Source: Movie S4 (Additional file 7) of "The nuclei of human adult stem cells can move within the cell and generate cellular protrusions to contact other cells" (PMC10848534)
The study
The authors culture human bone marrow-derived mesenchymal stem cells (hBM-MSCs) in neural induction medium (retinoic acid and dibutyryl cAMP) and use live nuclear labelling, time-lapse and confocal microscopy to study nuclear shape and position during neural-like differentiation.

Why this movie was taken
It belongs to a set of three, one for each nuclear shape class the authors define; this one is for nuclei they call tail-less. Cells were electroporated with histone H2B-eGFP, so green reports chromatin and marks the nucleus of transfected cells; other cells may show little or no green. The single panel appears to overlay green fluorescence on a grey phase-contrast view. White arrows, present in some frames, point to cell body projections. Widefield imaging, 40X objective, one image every 10 min, within the first 70 h after induction medium was added; the exact window of this clip is not stated. No clock or scale bar is visible in the frames checked.

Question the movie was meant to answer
How do the position of the nucleus and the position of the cell body and its projections each behave over time, and are they related?

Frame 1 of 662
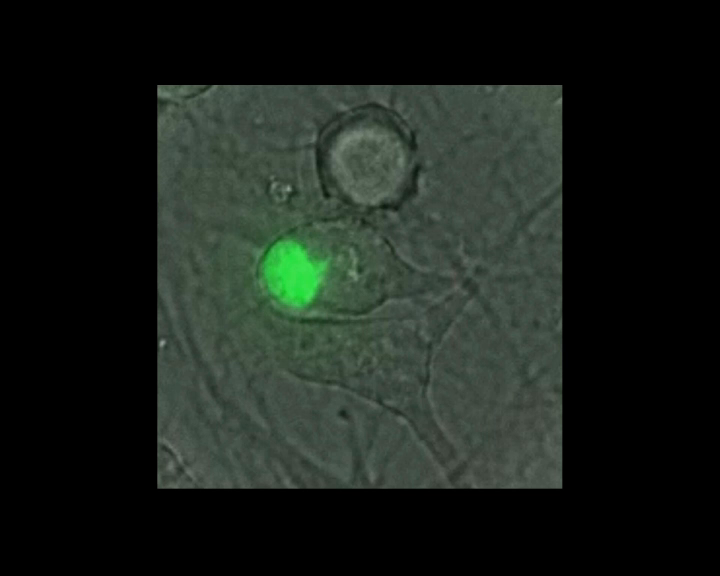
This is a human bone marrow stromal cell under neural induction: retinoic acid acts through nuclear receptors to change transcription, while dibutyryl cAMP activates PKA, which in other cells loosens actomyosin contractility and favours retracted, process-bearing shapes. The nucleus is held by lamins inside its envelope and by LINC complexes that couple it to actin, microtubules and their motors, so it can be pulled, turned or deformed as well as simply carried along. The movie asks whether the nucleus moves when the cell body and projections do, or on its own.

The labelled cell is already polarised. Its H2B-eGFP chromatin lies against the blunt, rounded end of a compact cell body, while the opposite end tapers into a thin projection. The nucleus is ovoid but not smooth: a short point of chromatin juts from the side facing the cytoplasm, beside a shallow indentation. Granular material lies on that side, possibly juxtanuclear organelles around the centrosome, though nothing here marks them. The point may reflect local cytoskeletal force, but one frame cannot show that.

A broader cell just below has drawn out processes of its own, thin spread cells surround both, and a rounded, unlabelled cell sits above, either dividing or poorly attached.

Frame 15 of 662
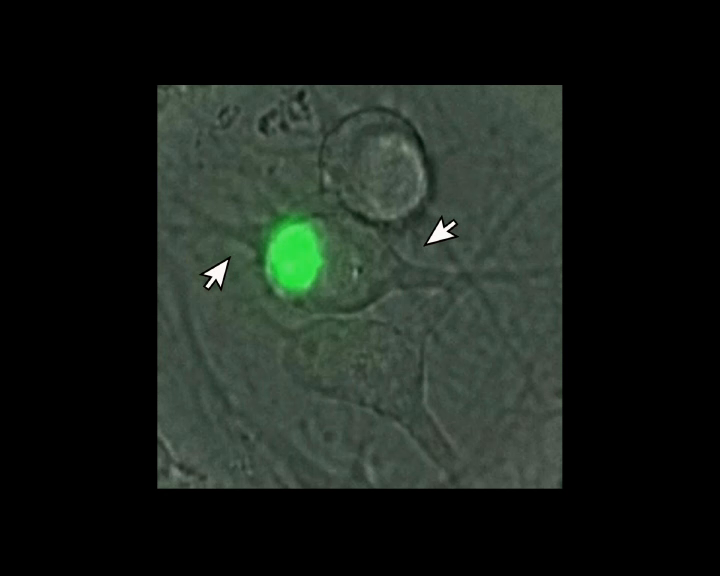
The nucleus is changing shape and shifting a little within a cell body that stays polarised. Its point of chromatin has shortened to a nub and then almost disappeared, and the shallow indentation beside it has filled out, leaving a smoother oval; bright H2B-eGFP glow may hide some fine contour. The earlier point therefore looks like a reversible deformation. Probably a local pull or push from the cytoskeleton eased and the lamina sprang back, although rotation of the nucleus could also turn the point out of view.

The nucleus has also moved slightly sideways, toward the rounded neighbour, while staying at the blunt end. The main projection at the opposite end keeps its position but has a more defined base. A second arrow marks a faint possible projection beyond the nucleus. This small shift without a matching change in the main projection hints at independence, but does not establish it.

The rounded neighbour remains rounded and shows no division; its contents have become off-centre.

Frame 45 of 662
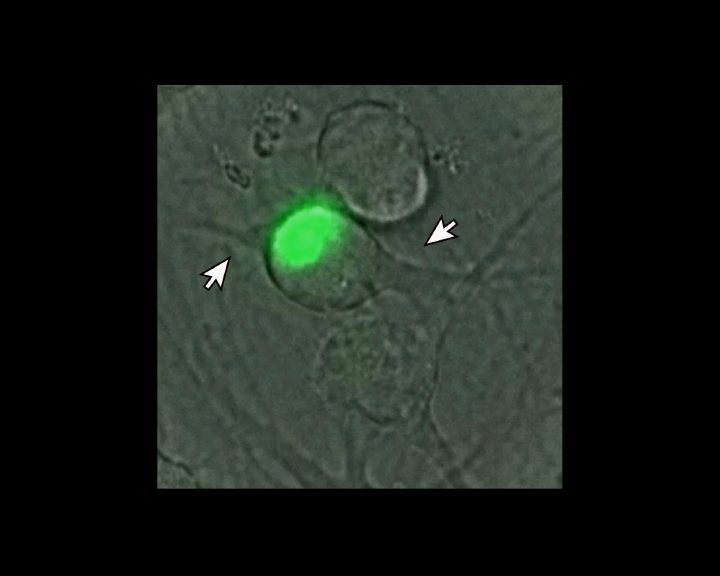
The labelled cell is pulling its body into a rounder, thicker form while its nucleus travels along the cortex and turns. The body's outline has become nearly circular, and the broad base of the main projection has narrowed. Thin processes still leave both sides, with the one beyond the nucleus now clearer, so the rounding has not erased polarity. Weakened adhesion, with cortical tension drawing the body in, probably explains this.

The nucleus slides from the blunt end toward the rounded neighbour, and its long axis tilts progressively with it. A bright cytoplasmic granule shifts the opposite way, as if the cell's contents were turning together, perhaps carried by dynein and microtubules or by cortical flow. The projections do not follow, which strengthens the case for independent nuclear movement.

The nuclear nub persists a little longer before smoothing, and the cytoplasmic face later looks slightly angular, so deformation is still reversible. The cell below also retracts and rounds; the upper neighbour stays round without dividing.

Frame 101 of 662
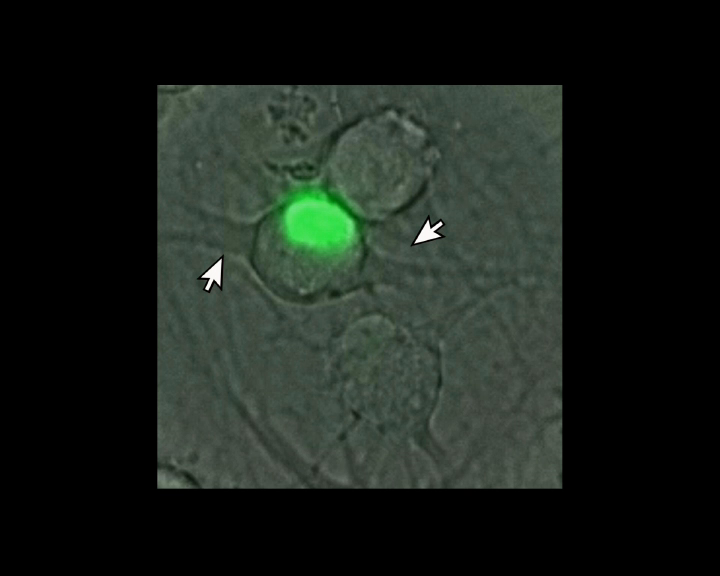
The nucleus keeps circling just beneath the cortex, apparently carrying its surroundings with it. Its H2B-labelled chromatin moves from the blunt side of the cell toward the contact with the rounded neighbour, and its long axis turns the same way, passing level and then tilting oppositely. The granules across the cell shift in the same rotational direction, roughly opposite the nucleus. That supports coordinated turning of the cell contents, probably driven by microtubule motors or cortical actin flow, over simple nuclear sliding. A twist of the whole rounded body between its attachments remains possible.

Processes persist on both sides and do not circle with the nucleus, which further supports independence. Late on, the process on the originally blunt side gains a broader base and the body edges toward it, even though the nucleus has turned away. The nucleus stays compact, with an angular cytoplasmic face but no tail.

The neighbour finally shows small blebs on its far edge, suggesting local detachment of membrane from cortex; it has not divided. The lower cell remains rounded with processes. A faintly labelled compartment in it, probably its own nucleus, also shifts, from the flank opposite its thickest process toward the side facing the labelled cell.

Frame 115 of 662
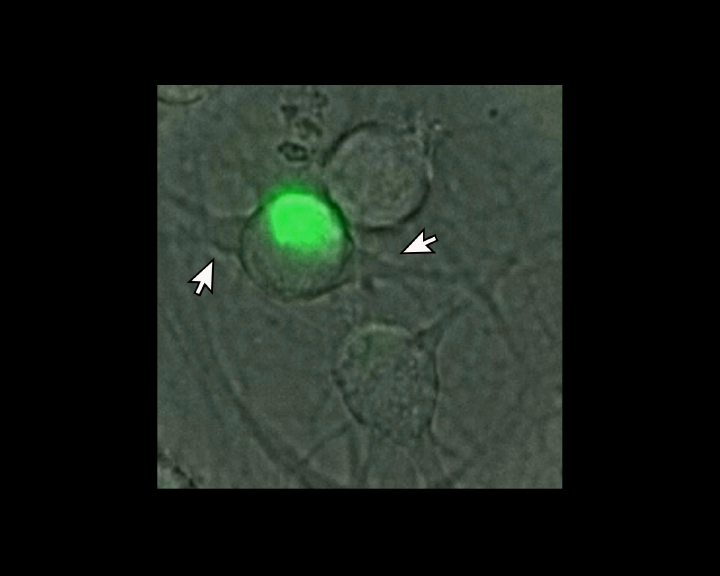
The cell body now does most of the moving and carries the nucleus with it. The body shifts away from the lower cell's side, toward the process opposite the rounded neighbour. Its trailing corner pulls free and becomes smoother, leaving a dark spot and a thin strand, probably as a weak adhesion gives way under cortical tension. Because the nucleus travels a similar distance, much of this displacement is shared, unlike the earlier circling.

Within the body, the nucleus stays against the cortex at the neighbour's side and turns only slightly. Its H2B-labelled outline becomes less flattened, with a dimmer shoulder along the contact side and no tail. This could be mild reshaping or a tilt out of focus. Both projections persist while the body slides between them, so their position still does not dictate the nucleus's.

The neighbour's blebs give way to loose beads at its far edge, perhaps shed membrane. The lower cell contracts and shows a clearer, cone-based process.

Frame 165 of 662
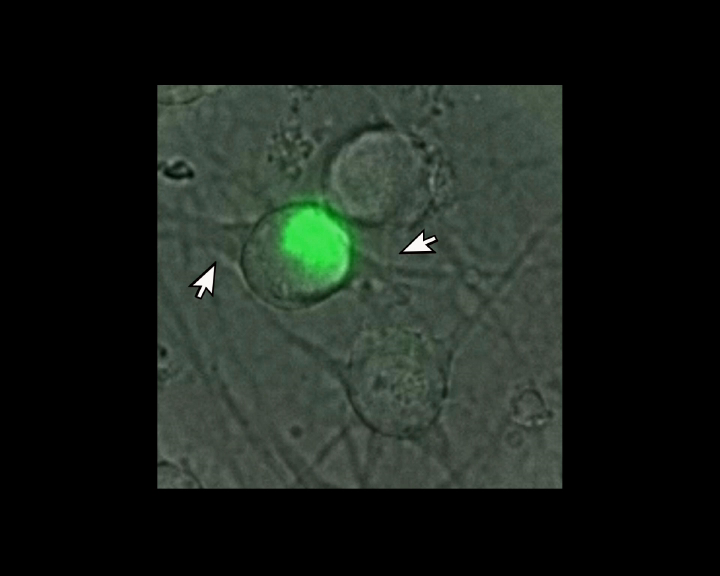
The nucleus resumes its circling while the cell body, after sliding earlier, stays nearly in place. The H2B-labelled chromatin moves around the cortex past the neighbour contact, toward the base of the projection opposite the originally blunt end. Most of the shift comes early, then it slows. Both projections hold their positions, so this supports independent nuclear movement, although turning of the whole rounded body between its attachments could still contribute.

The nucleus also changes from a blocky outline to an oval lying along the cortex, with a blunt, angular cytoplasmic face and no tail. Pressing against a curved cortex may flatten it, but rotation of an asymmetric nucleus would look similar.

A small round vesicle appears beside the projection base, separates and is soon gone from view, possibly a transient bleb or shed membrane. The neighbour stays round and undivided. The lower cell rounds further while extending long, thin processes, so body contraction and process extension can proceed together.

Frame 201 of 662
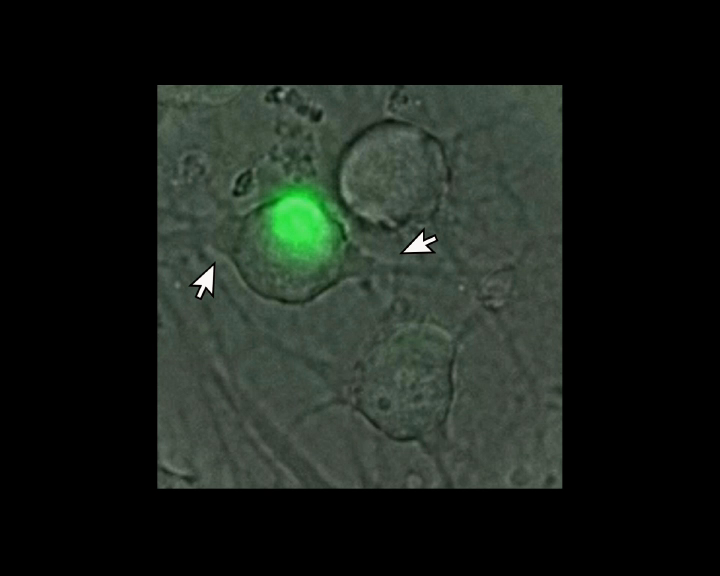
The nucleus reverses its circling. For most of the interval it stays near the base of the main projection, then over about half an hour late on it moves back along the cortex to the side beside the neighbour, about 40 degrees in all. This argues against a strictly one-way rotation and fits shifting forces, perhaps changing cortical flow or opposing microtubule motors; in migrating neurons, Nesprin-2 recruits both dynein and kinesin-1 to the nucleus (PMC11310688).

As it moves, its H2B-labelled profile becomes about a tenth smaller, rounder and slightly dimmer, with a soft halo facing the cytoplasm and still no tail. It may be relaxing from a flattened shape, but an oval nucleus turning end-on or leaving focus would look the same, so loss of volume cannot be inferred.

The body shifts little but builds broader bases at both persistent projections, first on the originally blunt side and later at the main projection. Cytoplasm is probably spreading back into them, yet the nucleus enters neither, strengthening the case for independence.

The neighbour remains round and undivided, its far edge now largely free of beads. In the lower cell, the faintly labelled compartment forms a smooth dome on the side facing the labelled cell, then shifts toward one flank as the outline turns angular. Its bulging therefore probably reflects its own nucleus pressing on the cortex, more than simple contraction.

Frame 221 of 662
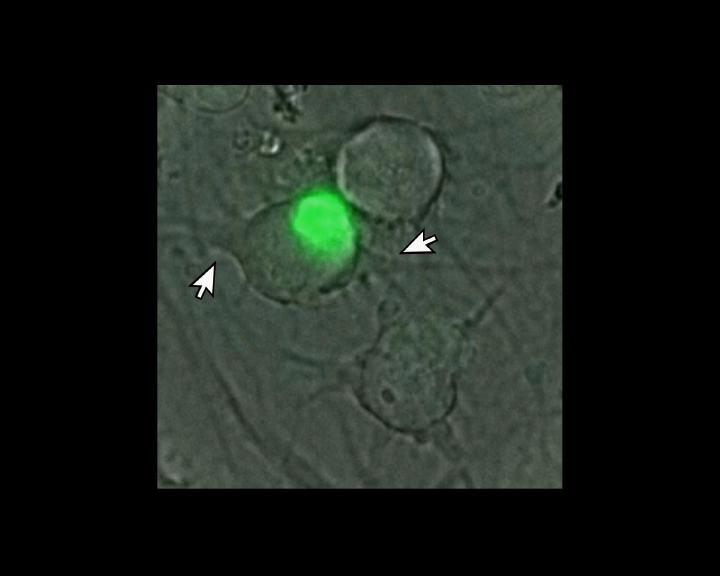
The nucleus gives up its brief backtrack and circles in its original sense again, pressing along the cortex into the corner nearest the rounded neighbour. It is partly carried by the body and partly moves within it. The body shifts modestly toward the neighbour, but the H2B-labelled chromatin travels two to three times as far and ends almost at the contact. Shared displacement and independent sliding therefore act together here, perhaps through cortical traction plus motors on the nuclear envelope.

The nuclear profile sharpens into an oval lying along the curved membrane, with a dimmer lower end and no tail, but its area stays about the same as after the backtrack. So the earlier decrease has not been recovered, and tilt, flattening or a real change in volume remain open.

Early on, the broad base of the projection under the neighbour rounds back into the body, leaving only faint strands and granular material. That cytoplasmic spreading was reversible. The opposite projection keeps its base as the nucleus moves away.

In the lower cell, the dome with the faintly labelled compartment moves on toward the flank beyond, as its outline turns ragged and then rounder. Its probable nucleus is thus also travelling around the cortex while its thin processes persist. The neighbour remains undivided.

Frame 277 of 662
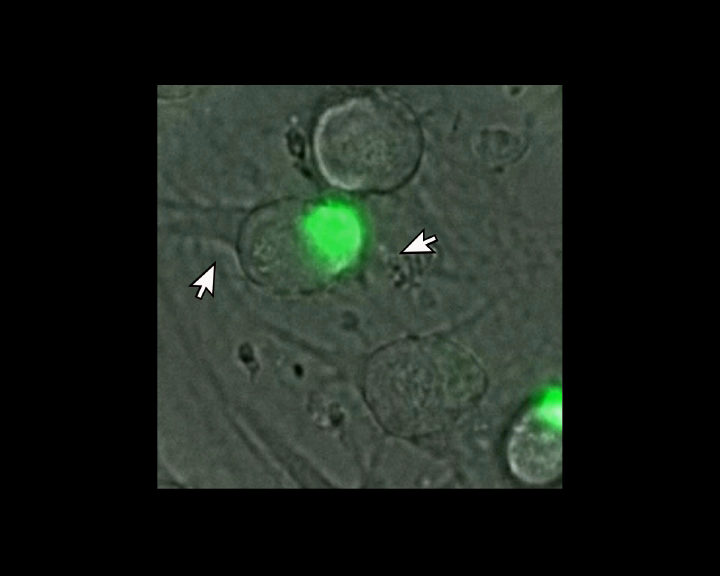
The nucleus nearly stops circling and stays against the cortex, while the cell body reshapes around it. For much of the interval the H2B-labelled chromatin only rocks back and forth. Late on it turns slightly and slides away from the neighbour toward the base of the main projection, in its original sense of travel, with a narrower lower end but no true tail. Cortical anchoring or balanced motor forces could explain the near-pause.

Meanwhile the broad base of the projection on the originally blunt side, now opposite the nucleus, rounds back into the body late on, leaving fine strands, and the body becomes a shallower oval. Cortical tension probably draws cytoplasm inward. Because the nucleus hardly responds, this again supports loose coupling. Granules gather at the end away from it, keeping their usual opposition.

The neighbour shifts over the cell and rounds again after a brief bulge at its lower side, so the nucleus does not simply follow the contact. In the lower cell, a rounded lobe containing the faintly labelled compartment swells out and swings toward the side away from the labelled cell, before the outline smooths to an oval. Its probable nucleus is circling as well, and seems to push the membrane out where it sits. A rounded, brightly H2B-labelled cell arrives late, its nucleus also eccentric; it may be crawling or drifting loosely attached.

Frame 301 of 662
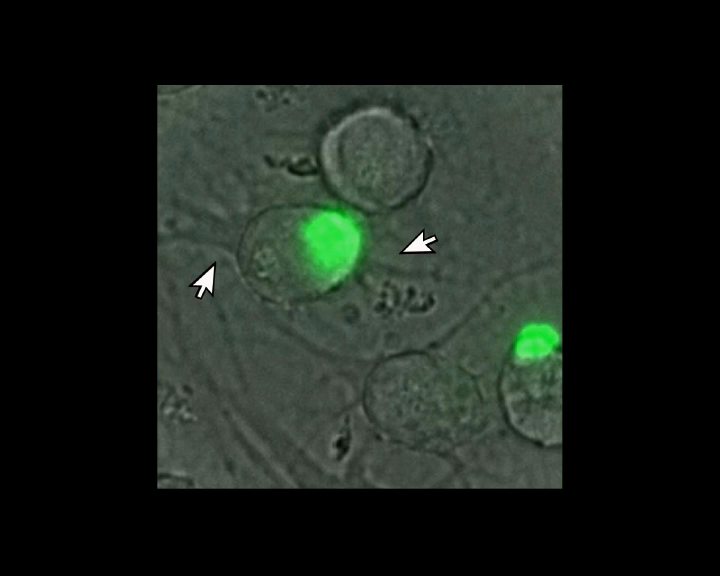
The labelled nucleus stays lodged at its cortical site, extending the pause: it turns only a couple of degrees in about 40 min. Body and H2B-labelled chromatin shift together, only slightly, toward the lower cell, so this movement is mostly shared rather than nuclear sliding. The still-rounded neighbour moves the same way and may be pressing on them, but cause cannot be assigned. The nucleus keeps a flattened cytoplasmic face and no tail, and the granule cluster remains opposite it. Cortical anchoring or balanced motor forces would explain this stability. Fine strands persist on both sides, though one opposite the nucleus fades.

The lower cell stays oval and keeps its long, thin process, with no clear growth toward the brightly labelled cell. Its faintly labelled compartment, probably its own nucleus, has settled on the side away from the labelled cell.

In the brightly labelled cell, the nucleus leaves view as the cell crosses the edge of the field, and returns as a compact, two-lobed profile at the cell's margin. Whole-cell turning or nuclear movement could reposition it; the lobes may be a fold or indentation, and do not establish division.

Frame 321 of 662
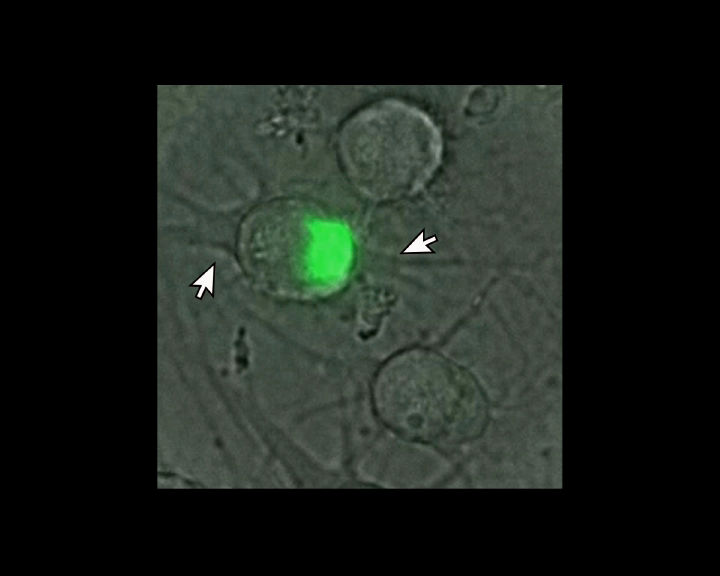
The nucleus stays lodged against the cortex but starts to reshape and slide again, mainly late in the interval. The H2B-labelled chromatin shifts a short way toward the lower cell while the granules opposite it move the other way, which fits a small turn of the cell contents, about 20 degrees in the original sense. A corner sharpens on its cytoplasmic face, which then becomes slightly hollow. Uneven cytoskeletal pulling could explain this, as could tilt; there is still no tail.

The rounded neighbour moves away and opens a gap crossed by fine strands, probably remaining adhesions. The nucleus does not follow, so that contact is not what holds it. Strands beyond the nucleus become clearer, and the opposite projection persists.

The brightly labelled cell jumps to the far side of the lower cell and is gone by the next image, which favours loose attachment or floating. The lower cell's process remains without it, so that cell was not needed as a target. The lower cell's faint signal also stays confined to a bounded compartment at one side after the bright cell has left. It is therefore unlikely to be stray light from that cell, and weak nuclear H2B remains the better reading. A dark, round vacuole-like inclusion, seen before, is clear again.

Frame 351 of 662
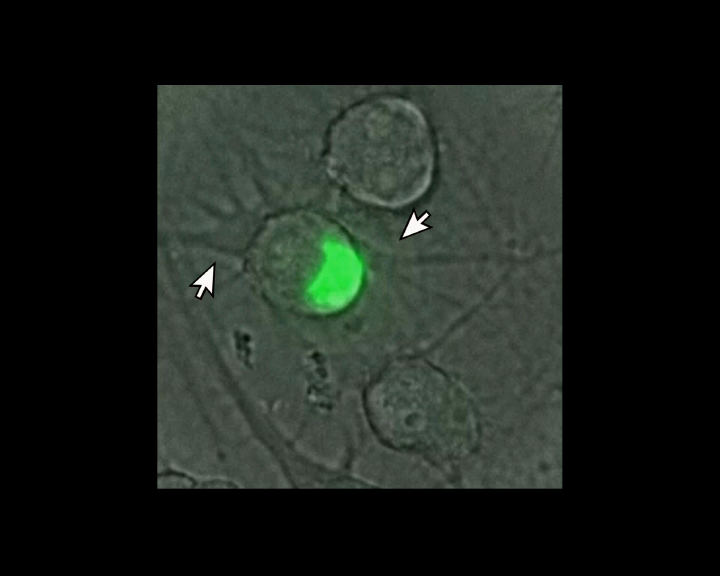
The nucleus bends into a kidney shape and continues its travel along the cortex in the original sense. The notch on its cytoplasmic face deepens into a smooth hollow, while the outer face follows the curved membrane. After an early pause, the H2B-labelled chromatin slides and tilts toward the lower cell's side, pauses again, then turns further. The body shifts the same way but less far, so part of the motion is shared and part is nuclear.

The hollow persists through about 50 min of successive images, which makes a brief tilt less likely as its cause. Something in the cytoplasm, perhaps centrosome-associated organelles or microtubules, may be indenting the nucleus against the cortex; nothing here labels them. The end nearest the neighbour stays pointed without extending into a tail.

Projections remain on both sides, and the one opposite the nucleus looks clearer at its base. The nucleus moves without following either, again supporting loose coupling. The neighbour drifts back closer, linked by a fine strand, while the nucleus moves away from it. The lower cell keeps its process.

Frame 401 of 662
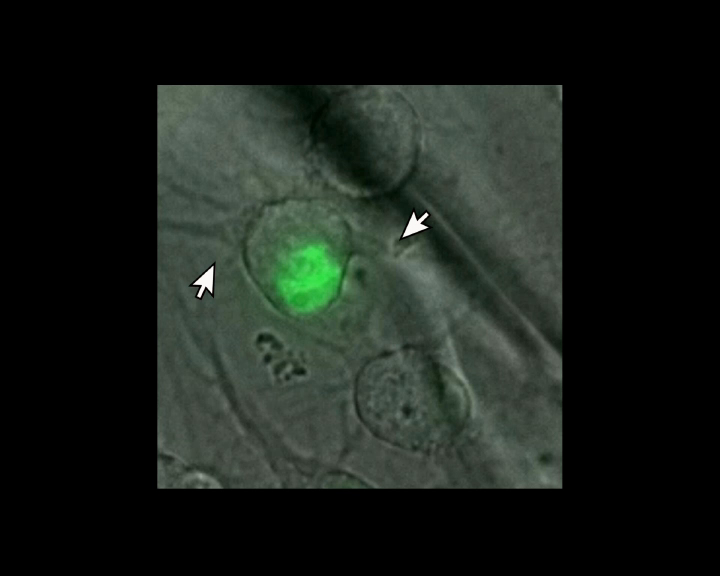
The nucleus loses its kidney shape while continuing its travel along the cortex in the original sense. The hollow fills out early, leaving a pointed upper end, then a short nub and finally a rounder profile with no tail. The H2B-labelled chromatin moves first toward the lower cell, then mainly sideways along the cortex, with a clear late shift. The body moves much less, so nuclear motion again exceeds shared displacement. Probably cytoskeletal pressure eased and the lamina recoiled, although turning could also hide the hollow.

The chromatin signal also dims gradually over more than an hour and internal bands appear, before an out-of-focus object crosses the cells at the very end, so that object did not cause them. The bands may be chromatin texture or nuclear folds, now visible because the signal is less saturated; the nucleus tilting or sinking out of focus could explain the dimming.

A small dark body comes clear beside the cortex around mid-interval, at about the place where a dark spot lay earlier, as the cell edge draws back from it. It is probably adherent material and not a new bleb. Strands persist on both sides, fainter at the end, and the nucleus enters neither. The neighbour comes back into near-contact as the nucleus moves away from it. The lower cell keeps its long process, hidden only when the object passes over it.

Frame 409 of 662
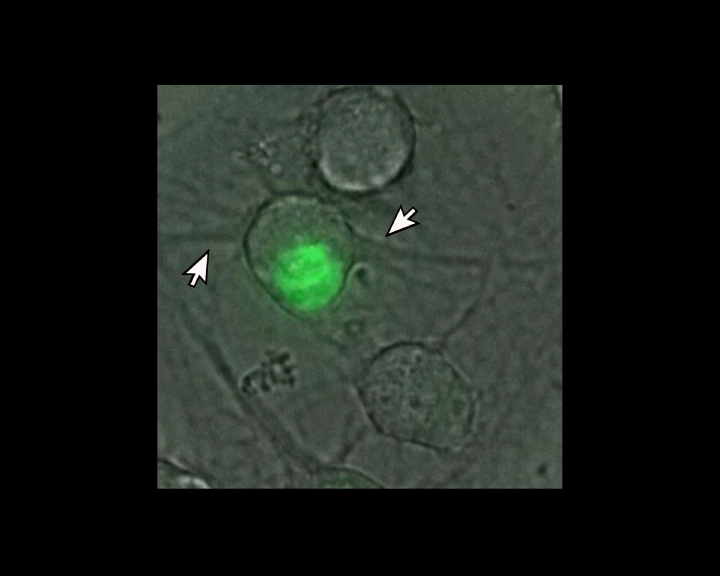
The nucleus pauses and rounds slightly while the cell body holds its place. Its H2B-labelled chromatin stays against the same stretch of cortex, turning only a few degrees, and the corner facing the small dark body softens, still without a tail. This probably reflects relaxing local pressure, though a slight tilt would look similar. The chromatin's internal bands persist, consistent with texture or folds in the nucleus.

Projections on both sides are clear again, the one opposite the originally blunt side tapering from a cone-shaped base. Clearer optics account for at least part of this, so new outgrowth cannot be claimed. The nucleus lies away from both bases, consistent with loose coupling.

The lower cell goes from rounded to angular, with its thin, curved process visible again where the object had lain. The neighbour remains round and undivided.

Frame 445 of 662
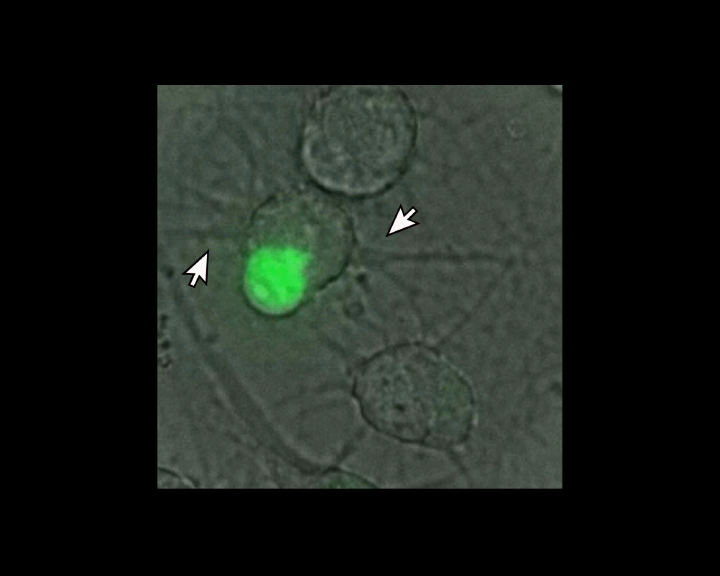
The nucleus keeps sliding along the cortex, about 50 degrees in an hour, and now sits in a rounded lobe of a cell body that otherwise stays put. Its H2B-labelled chromatin moves gradually away from the small dark body and the lower cell. The flank it leaves straightens and then bends slightly inward, so the nucleus may be pushing the membrane out, or cortical tension may be squeezing cytoplasm around it.

The cytoplasmic face flattens, one corner sharpens, and a shallow hollow forms beside it late on. This resembles the earlier kidney shape and suggests renewed local force, still without a tail. The brighter, crisper chromatin could be a focus change.

The broad projection base near the dark body draws back into the body while its distal strand persists; the nucleus heads the other way without entering the opposite projection, again fitting loose coupling.

The undivided neighbour widens, probably flattening or swelling. In the lower cell, a clearer internal boundary encloses the faint signal, which further supports weak nuclear H2B; this compartment stays on the same side while the labelled nucleus moves.

